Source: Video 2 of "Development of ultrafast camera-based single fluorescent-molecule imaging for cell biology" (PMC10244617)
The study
The authors build a very fast intensified CMOS camera system for imaging single fluorescent molecules, and test it on lipids and receptors moving in the plasma membrane of living human epithelial T24 cells at 37°C.

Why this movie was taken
It is part of the camera test on a membrane lipid. The phospholipid DOPE carries the dye Cy3; bright spots are single Cy3-DOPE molecules in the intact apical (upper) plasma membrane, lit by an oblique-angle 532 nm laser at 23 µW/µm². Left: the 256 x 256 pixel view-field (about 14 µm wide), scale bar 5 µm. Right: enlargement of the yellow square, with one spot selected by the authors marked by a circle, scale bar 500 nm. Recorded every 0.1 ms (10 kHz) for 750 frames (75 ms), replayed 167x slower. The counter (f) gives the recorded frame number; the file has fewer frames than were recorded, and opens with a labelled layout without image data.

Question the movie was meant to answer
Can single dye-labelled lipids be seen and followed at this frame rate, for how long, and how do they move?

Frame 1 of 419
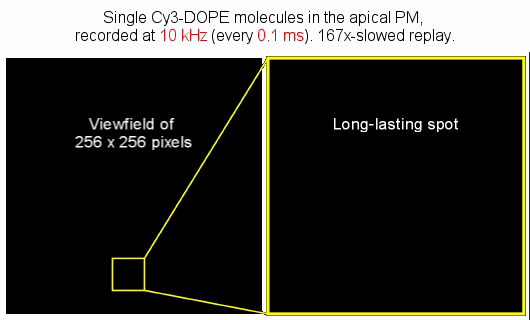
The system is the apical plasma membrane of a living T24 epithelial cell: a fluid lipid bilayer crowded with proteins and lined on its cytoplasmic side by an actin-based membrane skeleton. DOPE is an unsaturated phospholipid that should mix with the bulk fluid membrane, and its Cy3 tag reports the position of one lipid at a time, probably in the outer leaflet. Thermal collisions drive its lateral motion, with no motor or energy source needed.

In other work on T24 cells, such lipids diffuse rapidly within compartments about 100 nm across and hop to a neighbour roughly every 10 ms or so. The proposed barriers are actin fences and the transmembrane proteins anchored along them, which slow even outer-leaflet lipids. Sampling every 0.1 ms should catch many steps between hops, and 75 ms could span several hops, provided Cy3 emits enough photons before it bleaches or goes dark.

No molecule is visible yet, because this opening frame holds only the layout: the 14 µm field and an enlarged patch under 2 µm wide. The empty panels therefore say nothing about lipid density or dye state. The label "Long-lasting spot" warns that the chosen molecule was selected for its endurance, so its lifetime will not represent the typical Cy3-DOPE.

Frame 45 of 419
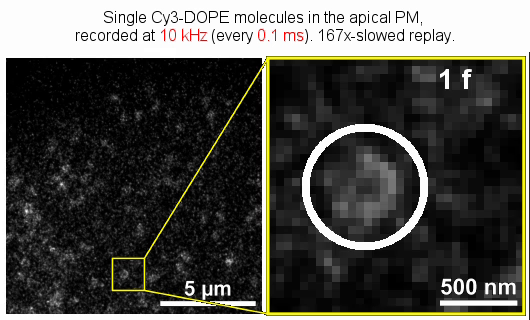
The apical membrane now shows many Cy3-DOPE molecules at once, sparse enough over much of the field to appear as separate faint spots. This is the first recorded frame (1 f), so their appearance marks the start of the data rather than lipids arriving or dyes switching on. Spots thin out toward the upper part of the field; uneven illumination, membrane height or the cell's outline could each explain that, so it need not reflect lipid sorting.

The circled lipid appears as a ragged crescent some 400–500 nm across, although the molecule itself is only nanometres in size. A freely diffusing lipid (roughly 5–10 µm²/s in other work) would move only about 50 nm in 0.1 ms, so diffraction and the few photons collected probably dominate this shape. The crescent should not be read as a membrane ring or a compartment. One exposure gives a position but cannot yet show diffusion, confinement or hopping.

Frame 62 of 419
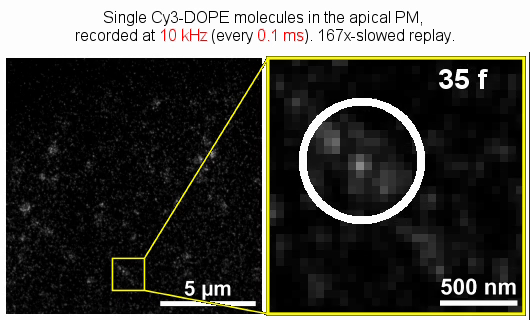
The circled lipid is wandering within the membrane: its tracked position shifts in changing directions rather than on a straight course, as expected for thermal diffusion. Single-exposure positions scatter widely, by up to about 200 nm in 0.6 ms near the start, but averaged over about 1 ms the lipid drifts only some 140 nm by 3.5 ms. Free diffusion at 5–10 µm²/s would typically carry it 240–340 nm in that time. This hints at slowed motion, but few photons and the light of crowded neighbours both add position error here, and so short a stretch cannot show a barrier.

About half of the distinct Cy3-DOPE spots dim or vanish within these 3.4 ms. The lipids probably remain in the membrane while their dyes bleach or enter dark states under the intense laser. The circled signal also becomes weaker and breaks into patches, most simply from photon scarcity in one exposure; the patches need not be separate molecules. The earlier crescent soon changed shape too, which supports reading it as photon noise.

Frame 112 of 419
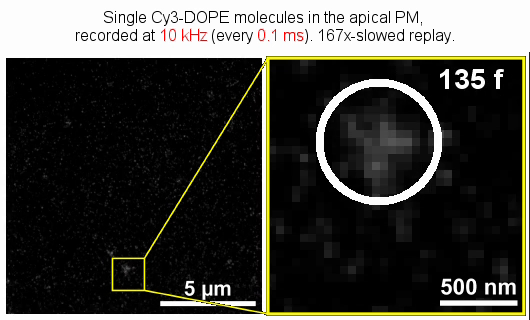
The circled lipid lingers for several milliseconds in one small patch of membrane, then edges out of it. Averaged over about 1 ms, its position from 3.5 to 11.9 ms stays within roughly 100 nm and ends about 85 nm from where it began; by 13.5 ms it has moved about 70 nm farther. Single exposures scatter more widely, mostly through position error. Unhindered diffusion at 5–10 µm²/s would typically carry it 400–600 nm in 8.4 ms, so slowed motion is better supported than before. The size and dwell resemble the actin-fenced compartments known in T24 cells, and the late move could be a hop. No barrier is visible, however, and steady diffusion at about 0.6 µm²/s would typically cover about 140 nm in the same time, so one slow lipid could look similar.

About nine in ten of the Cy3-DOPE spots are now gone and only a handful of weaker ones still flicker, as expected if the dyes mainly bleach rather than the lipids leaving. So sparse a field makes mistaken identity less likely. The circled dye nearly goes dark in one exposure at 5.5 ms and recovers by the next one shown, which probably reflects fluctuating photon output and detection or a brief dark state, not a change in the lipid.

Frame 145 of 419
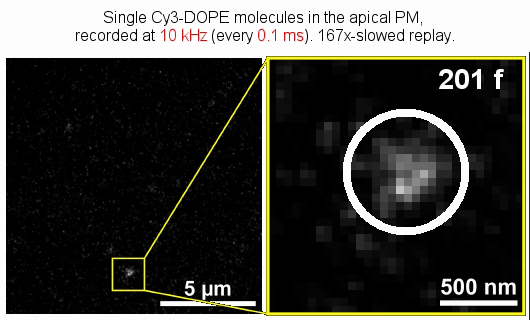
The circled lipid keeps diffusing but covers ground slowly, as if moving from patch to patch. Averaged over about 1 ms, it stays within roughly 110 nm from 13.5 to 17.5 ms, then travels about 155 nm by 20.1 ms through some of its brightest exposures, so this shift is real. Its net displacement since 13.5 ms is about 210 nm, whereas free diffusion at 5–10 µm²/s would typically give 360–510 nm. Once position error is allowed for, its spread suggests an effective rate near 1 µm²/s. Hopping across actin-anchored protein fences could produce this slowing, but so could a locally crowded, viscous membrane. The late shift comes in stages over about 2.5 ms rather than as one jump, so it need not be a hop.

The dye nearly vanishes in one exposure at 17.7 ms and is back in the next one shown, without a steady decline by 20 ms, so photon noise or brief dark states fit better than progressive loss. A few other Cy3-DOPE spots persist or reappear, so blinking probably adds to the bleaching I favoured earlier. The nearest flickers back about 1.3 µm away, making mistaken identity unlikely.

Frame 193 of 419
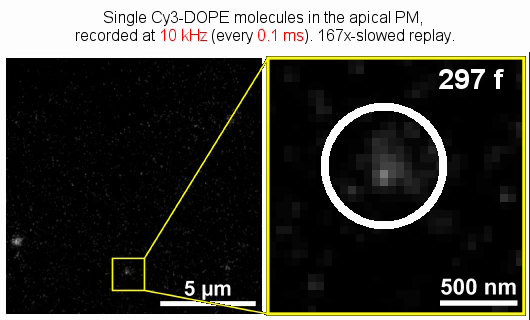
The circled lipid now lingers in one patch of membrane for about 7 ms and then shifts to a neighbouring one. Averaged over about 1 ms, its position from 20.7 to 27.5 ms stays within roughly 100 nm; between 27.5 and 28.7 ms it moves about 80 nm and remains there to 29.7 ms. Free diffusion at 5–10 µm²/s would typically give 440–620 nm over the whole 9.6 ms, yet it ends less than 100 nm from its start. A dwell followed by a hop between adjoining actin-fenced compartments would look like this, and the move falls in bright exposures, so position error cannot explain it. Slow, unhindered diffusion near 0.6 µm²/s would typically cover about 150 nm, however, and could also pause and move on by chance. A brief excursion near 26.5 ms falls in dim exposures and is probably mostly position error.

The dye flares again just after that dim moment, so it has not bleached. A bright Cy3-DOPE also appears near one edge of the field at about 27.5 ms and remains at 29.7 ms; it probably left a dark state there or diffused in from outside the field.

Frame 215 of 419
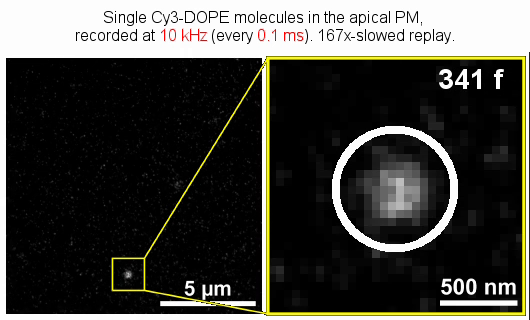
The circled lipid moves on to a new patch of membrane. Its averaged position shifts about 80 nm between 29.9 and 30.5 ms and does not come back: it lies on the far side through the following exposures and drifts another 70 nm or so by 34.1 ms, about 140 nm from where it began. The shift coincides with dim exposures, so its speed is uncertain, but its persistence makes it real. Free diffusion at 5–10 µm²/s would typically carry it 300–420 nm in these 4.4 ms. A hop into the next actin-fenced compartment would fit, but slow diffusion near 0.6 µm²/s would typically cover about 100 nm, so the move needs no fence.

The dye almost disappears at 29.9–30.1 ms and again at 32.1 ms, and recovers strongly by 34.1 ms, so the dimming was photon fluctuation or a brief dark state, not bleaching. The bright Cy3-DOPE near the edge vanishes between 30.5 and 31.1 ms. It lay roughly 0.5 µm inside the field, too far to leave easily by diffusion in 0.6 ms, so it probably bleached or blinked off.

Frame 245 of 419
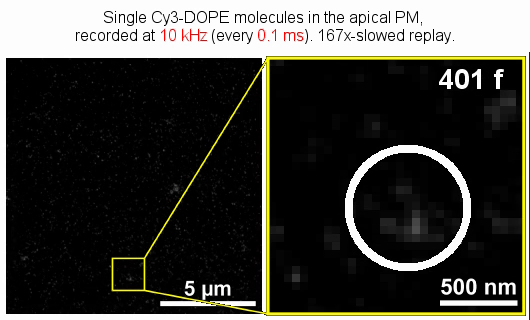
The circled lipid first stays in a small patch of membrane, then drifts out of it. From 34.1 to 37.1 ms its averaged position changes by only about 60 nm, while free diffusion at 5–10 µm²/s would typically carry it 245–345 nm. By 40.1 ms it has moved roughly 100 nm more, ending about 135 nm from its start. This later shift is spread over many exposures of ordinary brightness, so it is real, but it is gradual and need not be a hop. The spread suggests an effective rate well below 1 µm²/s once position error is allowed for, which strengthens the case for slowed motion. Dwelling in one actin-fenced compartment and then leaving it would explain this, but one lipid in a locally viscous or crowded patch would look similar.

Cy3 emission fluctuates, peaks at 36.1 ms, and falls abruptly to almost nothing at 40.1 ms, from ordinary brightness 0.2 ms earlier. Earlier recoveries make photon fluctuation or a dark state plausible, but one exposure cannot exclude bleaching. A faint Cy3-DOPE about 5 µm away also flickers, suggesting that such fluctuation is not peculiar to the circled dye.

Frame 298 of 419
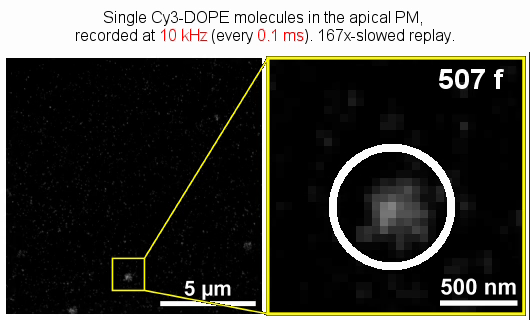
The circled lipid keeps wandering within a small region of membrane and has still not bleached. Its dye is bright again by 40.3 ms, within about 20 nm of its position before the loss, so the dark moment at 40.1 ms was photon fluctuation or a dark state lasting less than about 0.4 ms, most simply in the same molecule.

From 40.1 to 50.7 ms its averaged positions span about 150 nm and end less than 100 nm from the start, whereas free diffusion at 5–10 µm²/s would typically give 460–650 nm. It moves about 145 nm away by 45.5 ms, then returns about 115 nm by 47.5 ms. Several successive exposures place it at the far side, so this excursion cannot be blamed on position error, although the extreme point falls in a dim one.

The spread suggests an effective rate near 0.7 µm²/s. Hops out and back between actin-fenced compartments would keep it this local; a viscous, crowded patch could also.

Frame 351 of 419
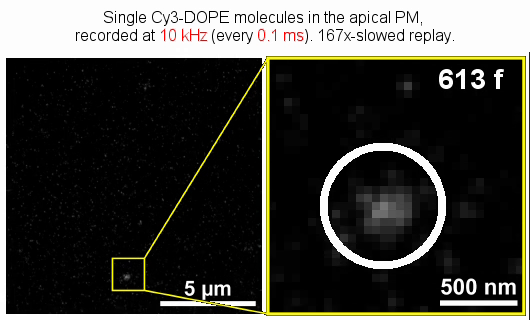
The circled lipid goes out and back again, so after another 10.6 ms it has gained little ground. It moves about 130 nm away by 56.1 ms, then returns past its starting region, ending about 60 nm from where it began. This turning point falls at one of the brightest exposures, so, unlike several earlier excursions, position error cannot easily explain it.

Free diffusion at 5–10 µm²/s would typically carry it 460–650 nm. The steps again suggest roughly 0.8 µm²/s, supporting the previous estimate. The positions span about 170 nm, wider than a typical 100 nm compartment in T24 cells, so hopping between adjoining actin-fenced compartments is plausible. Slow diffusion at this rate would typically give about 170 nm, however, so the small net displacement alone does not prove fences.

The dye still emits at 61.3 ms. Another Cy3-DOPE appears about 3 µm away by 52.5 ms and is gone by 56.1 ms, probably leaving a dark state and then blinking off or bleaching.

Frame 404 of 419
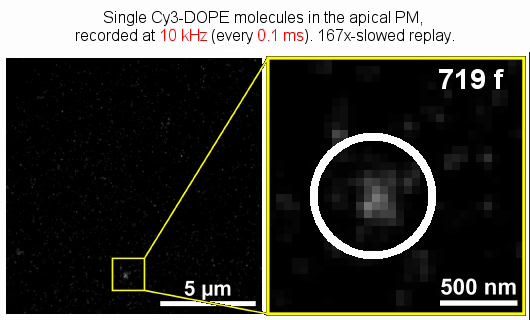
The circled lipid drifts about 180 nm by 68.3 ms and then turns back, ending roughly 100 nm from its start, while free diffusion at 5–10 µm²/s would typically carry it 460–650 nm. Its positions from about 66.5 to 68.9 ms agree on the far side through many exposures, so the outward drift is real although the exposure at 68.3 ms is itself dim.

Allowing for position error, the spread suggests about 0.5 µm²/s, too close to the earlier 0.7–0.8 to show that the lipid slowed. A 180 nm range would need at least one hop if compartments are about 100 nm wide. Slow, unhindered diffusion at this rate would typically cover about 150 nm, so fences are possible rather than proven.

The dye falls below detection in one exposure at 69.3 ms, is back at the next one shown, and fades briefly again near 71.6 ms before recovering. A complete loss flanked by normal signal fits a sub-millisecond dark state, though photon noise could contribute. The dye still emits at 71.9 ms, having lasted almost the whole recording.

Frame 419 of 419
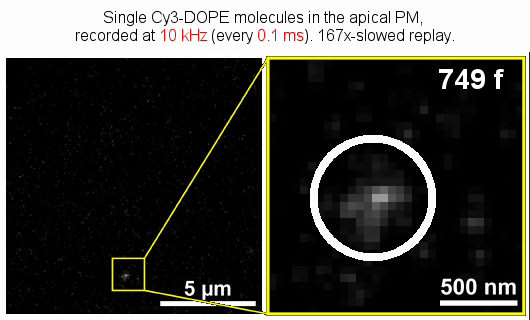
The circled lipid ends the recording in one small patch of membrane. From 71.9 to 74.9 ms its averaged position drifts only about 50 nm, whereas free diffusion at 5–10 µm²/s would typically carry it 245–345 nm. This stretch needs no hop: it fits inside one 100 nm actin-fenced compartment. It does not demand a fence either, because slow diffusion near 0.6 µm²/s would typically cover about 85 nm.

Its steps over fractions of a millisecond, mostly 40–60 nm, are about what position error alone gives: immobile Cy3 on glass, filmed the same way in a companion recording, scatters by about 27 nm along each axis. These short steps therefore cannot reveal fast motion between fences.

The dye dims at 73.3 ms and almost disappears at 74.7 ms, recovering each time, so photon scarcity or brief dark states again explain the change. Cy3 still emits at 74.9 ms, so its bleaching time was never reached. This one selected lipid shows that tracking for 75 ms is possible, not typical.

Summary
The apical plasma membrane of a T24 cell is a fluid bilayer in which thermal motion moves lipids sideways. In other work on these cells, actin-anchored protein fences divide it into compartments about 110 nm across, and Cy3-DOPE stays about 10 ms in each (PMC13310572). Many Cy3-DOPE molecules are visible at 0.1 ms. About half of the distinct spots are gone by 3.5 ms and about nine in ten by 13.5 ms, probably because their dyes bleach or blink while the lipids stay in the membrane. The circled lipid remains trackable to 74.9 ms, with brief dark moments (5.5, 17.7, 30, 40.1, 69.3 and 74.7 ms) from which it recovers by the next exposure or two.

It lingers in patches about 100 nm wide (3.5 to 11.9 and 20.7 to 27.5 ms), shifts between them, and later goes out and back (turning near 45, 56 and 68 ms). The whole track covers about 0.4 by 0.6 µm and ends only about 80 nm from its start. Free diffusion at 5–10 µm²/s would typically carry it 1200–1700 nm in 75 ms. After allowing for position error, its spread grows steadily at about 0.6 µm²/s. Hopping between fenced compartments would explain this, but so would slow, unhindered diffusion.

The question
The movie answers the question partly. It shows clearly that single Cy3-DOPE molecules can be seen at 10 kHz (frame 45) and that one can be followed for essentially 75 ms (frames 45 to 419), if brief dark moments such as frame 245 are bridged. It does not give a typical duration: this lipid was chosen for endurance, and most others had gone dark by frame 112.

The lipid wanders without a steady direction and spreads about ten times more slowly than a free lipid should (frames 112, 298, 351, 419). Cy3-DOPE does diffuse at about 6 µm²/s in actin-depleted blebs of another cell line (PMC4265843), and in a companion recording of this study one in a blebbed membrane ranges over about 1 µm within about 30 ms. The slowing is therefore clear here, and actin fences are its likely cause, but this movie does not itself test actin or show a barrier.

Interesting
1. The short steps hold the key but do not decide it. The lipid's displacement over 0.2 ms is about 58 nm, close to the 54 nm expected from the 27 nm per-axis scatter measured on immobile Cy3 in a companion recording; slow diffusion then explains everything. With the published 20 nm precision (PMC13310572), fast motion inside fences about 100 nm apart fits roughly as well. Confidence is moderate that this one track cannot separate them. Tracking immobile and diffusing Cy3 at matched brightness, at the full 0.1 ms rate, would test it.

2. The lipid returned towards membrane it had left, near 47, 61 and 72 ms, and finished near its start, which a slow random walk would do less than one time in twenty. Adjoining compartments with leaky fences could allow this. Confidence is low, because the pattern was noticed afterwards in one chosen track, and its longest pauses are no tighter than simulated slow diffusion gives. Many full tracks could be tested for repeated crossings at fixed places, in intact and actin-poor membrane.

3. Cy3 signals dimmed and returned in the circled spot and elsewhere, so some losses are probably dark states. The circled dye vanished completely at 69.3 ms and was back 0.2 ms later. Immobile Cy3 on glass fluctuates at least as much in a companion recording, so the flicker needs no lipid motion. Confidence is moderate for blinking in general, but low for any single event, since photon scarcity can look similar. Immobilised Cy3-DOPE at several laser powers and oxygen levels would separate blinking, bleaching and photon noise.

